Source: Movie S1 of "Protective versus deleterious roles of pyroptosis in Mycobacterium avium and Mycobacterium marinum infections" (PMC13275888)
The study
The authors infect zebrafish larvae with Mycobacterium avium, a nontuberculous mycobacterium, and film how macrophages and neutrophils respond, in comparison with Mycobacterium marinum.

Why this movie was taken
It is part of the live imaging of infected immune cells after a local infection. Larvae of the double transgenic line Tg(mpeg1:mCherry-F);TgBAC(mpx:EGFP), with macrophages marked by mCherry and neutrophils by EGFP, received about 50 CFU of E2Crimson-labelled M. avium in the tail fin at 3 days post-fertilization. Confocal imaging (20x objective) ran from 1 to 10.5 h post-infection, one frame per minute; this file has 60 frames in a single panel. The printed clock runs from 00:01 to 01:00, read here as hours:minutes; its zero relative to infection is not stated. Colours shown are cyan, magenta and yellow-orange. The text does not give the colour key; the small yellow-orange rods are probably the bacteria, but which of cyan and magenta is macrophage or neutrophil is unsure. No scale bar is visible in the frames.

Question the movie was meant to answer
How do macrophages, neutrophils and bacteria behave and interact at the infection site over time?

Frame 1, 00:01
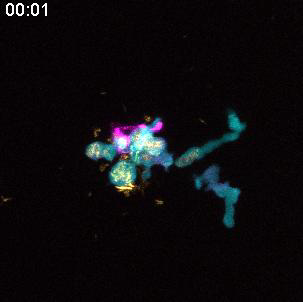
The zebrafish larval tail fin is thin and transparent, and at 3 days it relies on innate immunity alone, so macrophages and neutrophils face the injected M. avium without lymphocytes. Both cell types normally crawl through tissue toward microbial and damage signals, engulf bacteria into phagosomes and try to kill them there. Mycobacteria have waxy walls that resist digestion and can survive inside phagocytes. The movie asks which cells take up the bacteria and how they then move and interact.

Recruitment and, apparently, uptake are already under way. Leukocytes crowd together at the infection focus, and several hold bacterial signal within their outlines, most clearly a large rounded cell packed with it; in a projection, some could lie above or below the cell. A bundle of rods rests against that cell's edge, and other rods and clumps lie free nearby, so clearance is incomplete. Two elongated, bent cells beside the cluster have the shape of crawling leukocytes, and one seems to carry bacteria in its swollen end.

The numerous, evenly filled cells are EGFP neutrophils, and the single cell stretched along the cluster by a thin process is a macrophage outlined by membrane-targeted mCherry; the authors' separate neutrophil and macrophage tracking movies of this same field confirm the assignment and place its start at about 1 h after infection.

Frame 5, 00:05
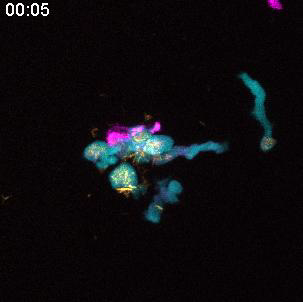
The fast leukocytes can carry bacteria away, while the cells packed with bacteria mostly stay put. The elongated cell beside the cluster crawls away from it, and the bacterial signal travels in its trailing end, even when only a thin tether joins that rear to the advancing body. This co-movement makes real carriage much more likely than chance overlap, and shows that a loaded cell can still migrate, probably with actin-driven protrusion in front and myosin contraction pulling up the rear.

The second elongated cell reaches a free pair of rods within a minute or two and stops over them. The rods shift and rotate on contact, suggesting it is touching them, though engulfment is not shown. By 00:05 another neutrophil stretches a long arm out of the cluster.

Such rapid reshaping is typical of neutrophils. The macrophage holds its place, a similarly labelled cell enters the field's edge, and the rods beneath the large rounded cell remain.

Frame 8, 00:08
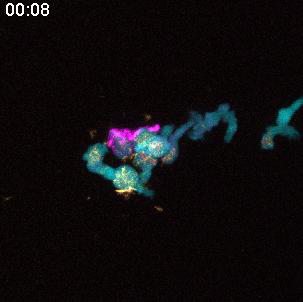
Touching a bacterium does not guarantee capture here. The neutrophil that stopped over the free rod pair crawls off by 00:06 and leaves the pair behind, only slightly displaced, so contact did not become uptake. It may have failed to engage enough phagocytic receptors, or it may only have passed above or below them. Over the next two minutes it swings round toward the focus, and by 00:08 a thin process seems to link it to the cluster. The cluster cell's long arm has meanwhile withdrawn, so protrusions here are exploratory and short-lived.

Carrying bacteria does not immobilise a cell's front. The departing carrier's loaded rear stays fixed while its front swings round and forks, probably a polarity change with the rear still adherent. At the focus, a loaded cell reaches the large packed cell with a thick arm and keeps contact, but no bacterial transfer is visible.

The resident macrophage begins to cup a rounded neighbour. By 00:08 its membrane arches over about half of a body with weak EGFP, roughly half as bright as the packed neutrophil, which could be early engulfment or overlap. The second macrophage has left the field.

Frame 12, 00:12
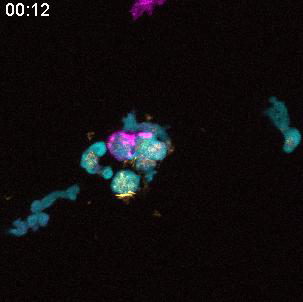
The resident macrophage closes its membrane around a neighbouring neutrophil. Until 00:10 the membrane borders only about half of this rounded body, but by 00:11-00:12 it runs round the whole margin. The body contains EGFP, though part of that comes from neutrophils crossing over it, and only faint bacterial signal. A complete ring in projection makes engulfment likely, but closure in depth is not shown.

The focus does not hold every leukocyte that reaches it: bacteria-poor cells can move on while loaded ones stay. The roaming neutrophil that had linked to the cluster enters it by 00:09, squeezes between its cells at 00:10, and emerges on the opposite side by 00:11. By 00:12 it is crawling away, stretched and lobed, with no obvious bacterial load; such speed and deformability are typical of neutrophils.

An arm beside the large packed cell reaches the free rod pair at 00:09-00:10, then retracts without it, a second contact without capture. The neighbouring loaded cell also withdraws its thick arm, so their contact was transient. The distant carrier repositions, keeping its bacteria. Another ruffled macrophage enters from the field's edge.

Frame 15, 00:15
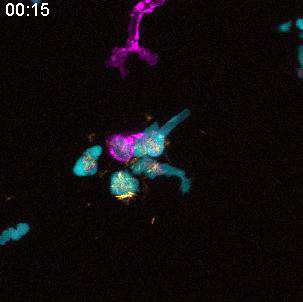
The resident macrophage has probably completed its engulfment of a neutrophil while another macrophage extends toward the focus. The resident's membrane stays closed around the body, and the EGFP inside falls to about half that of the packed neutrophil by 00:15. Such selective dimming suits a neutrophil inside a maturing phagosome, though depth overlap is not fully excluded. The bacterial signal there is faint.

From 00:13 to 00:15 the newcomer's front advances roughly two leukocyte widths behind a narrow stalk and splits into ruffled lobes. Such forking suggests competing actin-driven protrusions testing different paths, probably guided by signals from the bacteria or the cluster, though its direction alone does not prove chemotaxis.

The distant carrier leaves the field with bacterial signal still in its trailing end, so loaded cells do not always stay behind. The bacteria-poor roamer is leaving on the other side.

Within the focus, a loaded cell sends out a long, bent arm while its bacteria remain in the body, and a straight process projects from the upper cluster. The loaded cell beside the cluster withdraws its small lobe and compacts.

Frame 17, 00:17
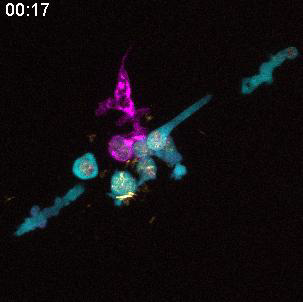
Recruitment to the focus has resumed. The approaching macrophage commits to one path: its front narrows and surges by 00:16, then by 00:17 its vacuolated body follows, trailing a thin tail, and a process reaches the resident macrophage. Side lobes persist, so it steers by extending several protrusions and advancing along one. It passes close to a free bacterial clump without visibly taking it up; signals from the cluster may be guiding it, but that is a guess.

Two elongated neutrophils also crawl inward from opposite edges. One carries faint bacterial signal in its trailing end; tracking in the wider field of the same larva identifies it as the departed carrier and the other as the roamer, so both exits were reversals.

The resident macrophage's cargo keeps losing EGFP: by 00:17 it has less than a third of the packed neutrophil's brightness, while faint bacterial signal remains within the closed ring. This strengthens the case for engulfment and phagosome maturation.

The loaded cell withdraws its long bent arm and extends toward the large packed cell, while faint processes appear beside the rod bundle. The upper straight process lengthens, its bacteria staying in the body.

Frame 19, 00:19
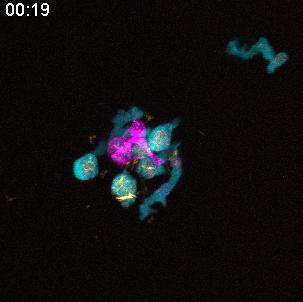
The infection focus is tightening as phagocytes arrive. The approaching macrophage pulls in its side lobes and tail and by 00:19 is compacted against the resident one, consistent with rear contraction after its front gained a hold. A membrane-rich process now runs between the loaded cells, but the two macrophages' boundaries merge, so its owner is unclear, as is whether they have fused or only touch. The newcomer's membrane partly covers the ringed body and blurs its outline, yet the EGFP inside has dropped to about a quarter of the packed neutrophil's, as expected if this neutrophil stays engulfed.

The inward-crawling roamer passes the loaded cell beside the cluster at 00:18. Lobed protrusions beyond the macrophages at 00:19 are its front, given the continuous trail behind them.

Another neutrophil emerges from the cluster, forks, then stretches toward the free rod pair, faint bacterial signal remaining in its rear. Its tip reaches the rods, but uptake is not shown. The upper straight process largely retracts. The distant carrier repeatedly redirects its front while its loaded rear moves little, so its return has stalled.

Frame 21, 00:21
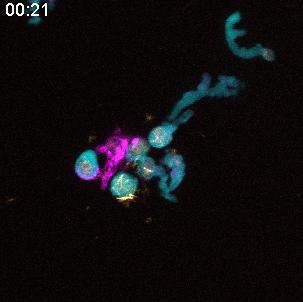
The newcomer macrophage turns to a second loaded neutrophil. By 00:20 it has withdrawn the process between the inner loaded cells and extends arms toward the loaded cell beside the cluster and the large packed cell. By 00:21 membrane signal lines the edge of that outlying neutrophil, which has lost its lobes and rounded up; this suggests close contact or early wrapping, but no engulfment or bacterial transfer yet. The first ringed body remains with the resident macrophage, still enclosed by membrane, and its EGFP has almost gone.

The roaming neutrophil behind the macrophages streams over a free clump at 00:20 and away from the focus by 00:21, leaving the clump in place. The forked neutrophil likewise pulls back from the rods and folds up, so touching again fails to guarantee capture. It meets a lengthening process, probably from an inner loaded cell. The large packed cell rounds up, its rod bundle still at its edge; the distant carrier's loaded rear shifts slightly inward, and another neutrophil enters the field.

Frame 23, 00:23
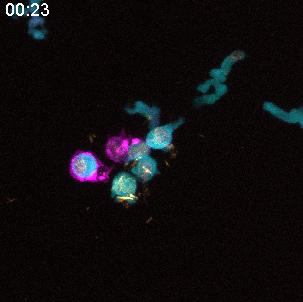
The newcomer macrophage appears to be engulfing a bacteria-loaded neutrophil, the second such event here, which would pass on its bacteria along with the cell. At 00:22 its body flows into a thick cup at the base of the outlying loaded cell; by 00:23 membrane signal encircles that cell, with a vacuolated remnant behind. Complete closure in depth is unproven. The target had extended lobes until about 00:15 but has been round since; whether it was dying, and what marks it for uptake, is unknown. The resident macrophage stays with its own ringed, EGFP-poor cargo, and the two macrophages separate, so they had touched rather than fused.

The large packed cell's cytoplasm now extends past its rod bundle, perhaps the start of uptake. The neighbouring inner cell withdraws its process and rounds up. The formerly folded neutrophil passes the upper loaded cell and spreads over a free clump, leaving rods behind. The distant carrier finally brings its loaded rear inward, while the streaming neutrophil is leaving the field.

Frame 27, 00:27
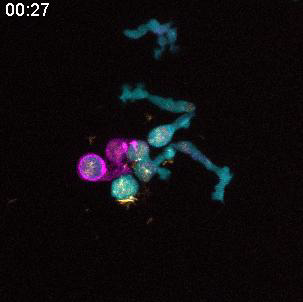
The newcomer macrophage has very probably completed its engulfment of the loaded neutrophil. Its membrane now forms an even ring around a rounder target whose EGFP starts to fade at 00:25 and is about halved by 00:27, while bacterial signal persists. Neighbouring neutrophils stay bright, arguing against bleaching; the first engulfed neutrophil dimmed the same way. In other zebrafish larvae, engulfed bead-laden neutrophils also lost EGFP while the bead dye persisted, probably through phagosome acidification [PMC6746390]; protein loss or leakage could contribute here. The bacteria have thus probably changed host, though their survival is unknown. Despite its load, the macrophage withdraws an outer lobe by 00:27 and extends a membrane-rich process into the cluster.

The formerly folded neutrophil releases another free clump at 00:24, slips past the upper loaded cell, forks, then stretches away with faint bacterial signal in its rear. The distant carrier brings its loaded rear to the focus while its front swings past. The streaming neutrophil has left; the one crossing far from the focus is a different cell.

The cytoplasm beyond the rod bundle retracts by 00:25, leaving the bundle outside, so my suggestion of early uptake was wrong. An inner loaded cell extends forked arms toward other rods, without visible capture.

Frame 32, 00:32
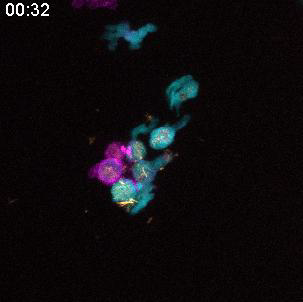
The macrophage that engulfed the loaded neutrophil now carries its cargo into the focus, so uptake has not immobilised it. The ringed target moves about two-thirds of its own diameter inward and stays tightly enclosed to 00:31; its EGFP falls to about a quarter of its starting level while its bacteria remain, which further supports completed engulfment. It comes to lie beside the first engulfed body, whose EGFP has gone. By 00:32 the rim blurs and an outer lobe forms, probably as the macrophage reshapes around its phagosome, though a depth shift could contribute. Its membrane process, or its neighbour's, reaches the large packed cell's inner edge without engulfing it.

The loaded neutrophil beside the focus reverses polarity: it retracts its outward front by 00:29, then apparently threads a new one through the cluster and beyond the packed cell by 00:31. Its bacteria trail in the rear, and by 00:32 the front spreads near the rod bundle, without uptake. The other elongated neutrophil contracts around its loaded rear, extends the opposite way and folds up.

An inner cell sends a thin process toward a free clump, and another macrophage appears at the field's edge.

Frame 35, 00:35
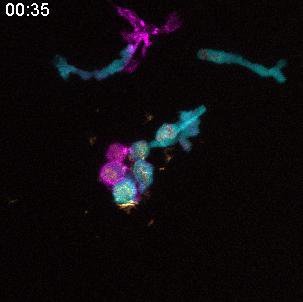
The focus keeps its heavily loaded cells while mobile neutrophils leave and another macrophage arrives. The folded neutrophil unfolds by 00:33, then stretches outward and forks at its front by 00:35, with bacterial signal in its rear, so it is again carrying bacteria away. The macrophage advances from the field's edge and branches into several arms; one overlaps an elongated neutrophil's rear, which could be contact or passing at another depth.

The neutrophil beside the cluster also pulls out, withdrawing its end from between the cells and leaving a free clump that overlapped its rear at 00:32, so I may have overstated its load. A lobe remains beneath the rod bundle at 00:34, after this neutrophil has separated, so a cell staying in the focus also protrudes there; the threaded front was probably the departing neutrophil's, though overlap leaves some doubt.

The upper loaded cell extends, retracts and re-extends a straight process within three minutes, its bacteria staying in the body: probably anchored probing. The engulfing macrophage withdraws its outer lobe and retains its dim, ringed cargo. The rod bundle remains.

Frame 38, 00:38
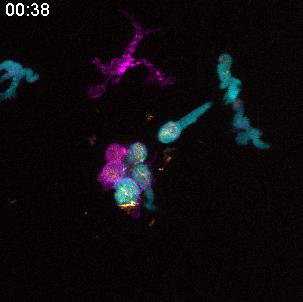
The resident macrophages appear to be spreading over the loaded cells, while mobile neutrophils leave and another macrophage closes in. By 00:38 thin membrane signal edges the inner loaded cells and a lobe emerges beside the rod bundle. This could be early wrapping or probing, but neither another engulfment nor rod uptake is shown. An inner loaded cell also extends an arm toward other free rods, without capture.

The arriving macrophage shifts its body inward behind two diverging arms, trailing a thin tail. The elongated neutrophil it overlapped pulls away by 00:36, so any contact was brief.

The neutrophil that left the clump behind crawls away with faint bacterial signal in its rear through 00:38, so it does carry a small load after all. The other outward-bound neutrophil retracts its front, compacts by 00:37, and then repolarises toward that cell's rear, perhaps following it. The upper loaded cell detaches from the cluster, and its straight process retracts and regrows within two minutes, supporting repeated probing from a nearly stationary body.

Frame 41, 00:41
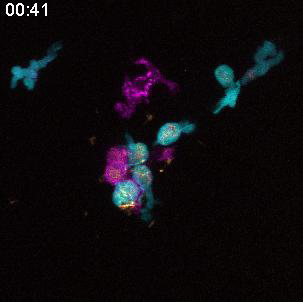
A resident macrophage may now be taking up free bacteria. From 00:39 a membrane-rich patch, probably the end of its thin process, covers the free clump beside the inner loaded cells and stays for three frames. By 00:41 the exposed part of the clump is smaller, which fits partial uptake, but the patch's link to a macrophage body is faint and closure is unproven. The engulfing macrophage keeps its ringed cargo; the rod bundle persists.

The arriving macrophage extends along one arm at 00:40, then abandons it, gathering its vacuolated body behind a lobe nearer the focus: again, probing several paths before committing.

The two outer neutrophils do not follow one another, correcting my suggestion. The dimmer withdraws its front by 00:40 and drives a new one the opposite way, its bacteria trailing, while its neighbour points a front toward the focus. Among the heavily loaded cells, an inner one extends, retracts and regrows an arm near free rods without capture, and the upper one keeps probing from a fixed body.

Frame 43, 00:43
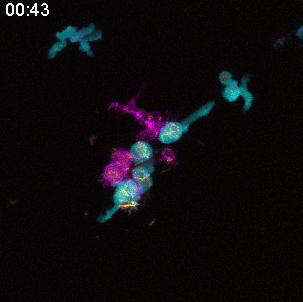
The arriving macrophage commits toward the infection focus, but not along the lobe I highlighted last time. By 00:42 a second arm crosses a free bacterial clump and reaches the upper loaded cell. By 00:43 the body has poured into that arm, trailing two thin tails. The clump now lies within its outline but has not moved, so uptake is possible but unproven, and no membrane yet encircles the loaded cell.

Uptake by the membrane-rich patch looks likelier: it rounds up with bacterial signal inside, leaving a thin rod outside, though its owner remains unclear.

The inner cell withdraws its long arm as a new one appears beneath the large packed cell. Either cell could own it, and the rod bundle remains.

The upper loaded cell regrows a longer process. Of the outer neutrophils, the dimmer streams out of the field, its bacteria-bearing rear stretched faintly behind; its neighbour swings its front away from the focus. Another neutrophil crawls past at a distance, repeatedly forking, so it is not clearly being recruited.

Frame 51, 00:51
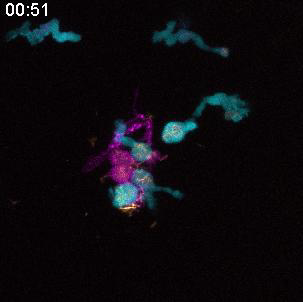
The arriving macrophage joins the resident macrophages, while membrane-rich processes take hold of bacteria at two places. By 00:46 the newcomer has slid between the upper loaded cell and its neighbour, leaving a thin tail; by 00:51 its arms form an open loop that encloses no target. The free clump it covered stays in place at its edge, which argues against uptake, and it has not engulfed the upper loaded cell.

The membrane-rich patch holds its position until 00:48, then stretches and shifts inward by 00:51, pulling the thin rod with it. This supports firm capture and probably a tether to a macrophage. An outer neutrophil's long arm touches the patch at 00:48, then withdraws without visibly taking the cargo.

Beside the packed cell, bright macrophage membrane appears at 00:47-00:48, and from 00:49 fine bacterial signal runs along its flank within that membrane, where little was seen before. A macrophage process has probably picked up or pulled in rods there. The rod bundle itself remains, so their source is unclear.

The upper loaded cell briefly points its process into the cluster at 00:44, then regrows it outward. A neutrophil with bacteria in its rear enters the field, the dim one returning, but it passes the focus at a distance.

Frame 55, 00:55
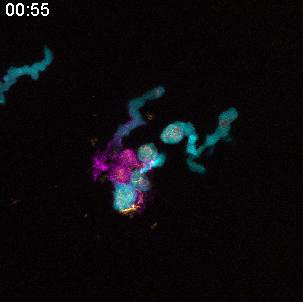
The arriving macrophage ends its search without taking the free clump. Its open loop collapses from 00:52, and by 00:55 its bright, ruffled membrane is probably what has gathered on the far side of the resident macrophages, while the clump lies exposed where the loop had been. This rules out lasting uptake there.

The neutrophil I described as passing at a distance turns inward instead. It streams toward the focus at 00:53, briefly forks on reaching the macrophage's arm, then extends along that arm by 00:55, still trailing bacteria. It may be following contact or chemical cues, though overlap in depth is possible.

The captured patch and its thin rod are drawn further in, and an inner loaded cell's process now covers them; transfer is unproven. On the packed cell's flank the fine bacterial strand stays within macrophage membrane, so that capture persists. The other inner cell's long process sweeps beneath the packed cell at 00:53, then retracts without taking the rod bundle. The upper loaded cell tries one direction, rounds up, then extends a long hooked arm that meets an incoming neutrophil's front; its bacteria stay in the body.

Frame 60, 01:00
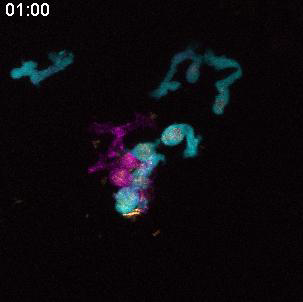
The macrophage renews its search while neutrophils keep patrolling without settling. The incoming neutrophil reverses by 00:56 and streams outward, so contact with the macrophage's arm did not retain it. It overlaps another neutrophil, forks at 00:59, and by 01:00 sends a new front toward the focus, with bacterial signal in its rear. Such rapid switching suggests competing actin fronts rather than steady chemotaxis.

The macrophage's thinned arm reaches the free clump by 00:58, then its membrane forks as its bright portion spreads off the cluster, but the clump stays put and uptake is unproven.

The upper loaded cell withdraws its hooked arm, probes beside the clump at 00:59, then extends back the other way, its body and bacteria nearly fixed. An inner process curves past the rod bundle at 00:57 and retracts without it. Both bodies engulfed earlier remain in the focus as macrophage-labelled spheres without EGFP but with bacterial signal, faint in the first. The hour ends with bacteria inside anchored neutrophils and macrophages, carried by mobile neutrophils and still free: phagocytosis is active, but clearance is incomplete and killing is not shown.

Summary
In a larval fin without lymphocytes, neutrophils take up mycobacteria and macrophages then engulf whole neutrophils. From 00:01, neutrophils hold bacteria at the infection focus. The heavily loaded ones stay nearly fixed and extend short-lived probing arms, while lightly loaded neutrophils crawl in and out with bacteria in their rear, often reversing. Two neutrophils are very probably engulfed. The resident macrophage cups one from about 00:08 and surrounds it by 00:11–00:12; its EGFP fades to near background by 00:27, with faint bacterial signal inside. A second macrophage arrives between 00:13 and 00:19 and surrounds a loaded neutrophil at 00:22–00:23, whose EGFP halves between 00:24 and 00:27 and is almost gone by 00:42 while its bacterial signal persists. By 00:32 that macrophage has moved its cargo inward. Both bodies remain macrophage-labelled at 01:00. A third macrophage approaches from about 00:32, joins the focus by 00:46–00:51 and spreads again at 01:00. From 00:39 to 00:55, a membrane-rich patch probably captures part of a free clump and is drawn in, and from 00:49 macrophage membrane beside the large packed cell holds a fine strand of bacteria. The rod bundle against that cell persists throughout.

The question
The movie answers the question largely. It shows clearly that mobile neutrophils and nearly fixed, loaded ones coexist (00:15, 00:27, 01:00), that bacteria travel with neutrophils (00:01–00:05), and that macrophages converge on the focus (00:15–00:19, 00:41–00:51). Engulfment of neutrophils is very probable twice (00:08–00:17, 00:22–00:27), so bacteria probably passed from neutrophil to macrophage; this is clearest for the second. Uptake of free bacteria by macrophages is less certain (00:39–00:55). The cell assignment is supported by the authors' separate tracking of the two cell types in this field. The movie shows neither bacterial killing nor growth, covers one focus for about the second hour of infection, and includes no *M. marinum* comparison.

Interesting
First, both engulfed neutrophils lose EGFP within minutes while bacterial signal remains and neighbouring neutrophils stay bright. Zebrafish macrophages that engulfed bead-laden neutrophils did the same, which was attributed to acidification [PMC6746390]. Bacteria may thus enter macrophages inside neutrophils. I am confident of engulfment but less so of the cause, or of whether the neutrophils were dying. A pH-resistant neutrophil reporter, an acidification probe, a death reporter and a bacterial viability reporter would test this.

Second, heavily loaded neutrophils barely move their bodies yet keep probing, while lightly loaded ones migrate. Load may impair rear retraction, or adhesion or early death may hold these cells. The second engulfed neutrophil had rounded up several minutes before uptake, but the large packed cell stayed uneaten. The pattern is clear but covers few cells. Tracking speed against bacterial load, with a death reporter and inert beads as a control, would separate these explanations.

Third, neutrophils repeatedly overlap free rods without taking them (00:05–00:09, 00:19–00:21). Poor opsonisation, clump geometry or missed depth could explain this. I am moderately confident that contact often fails. Rapid three-dimensional imaging with pre-opsonised bacteria would test it.

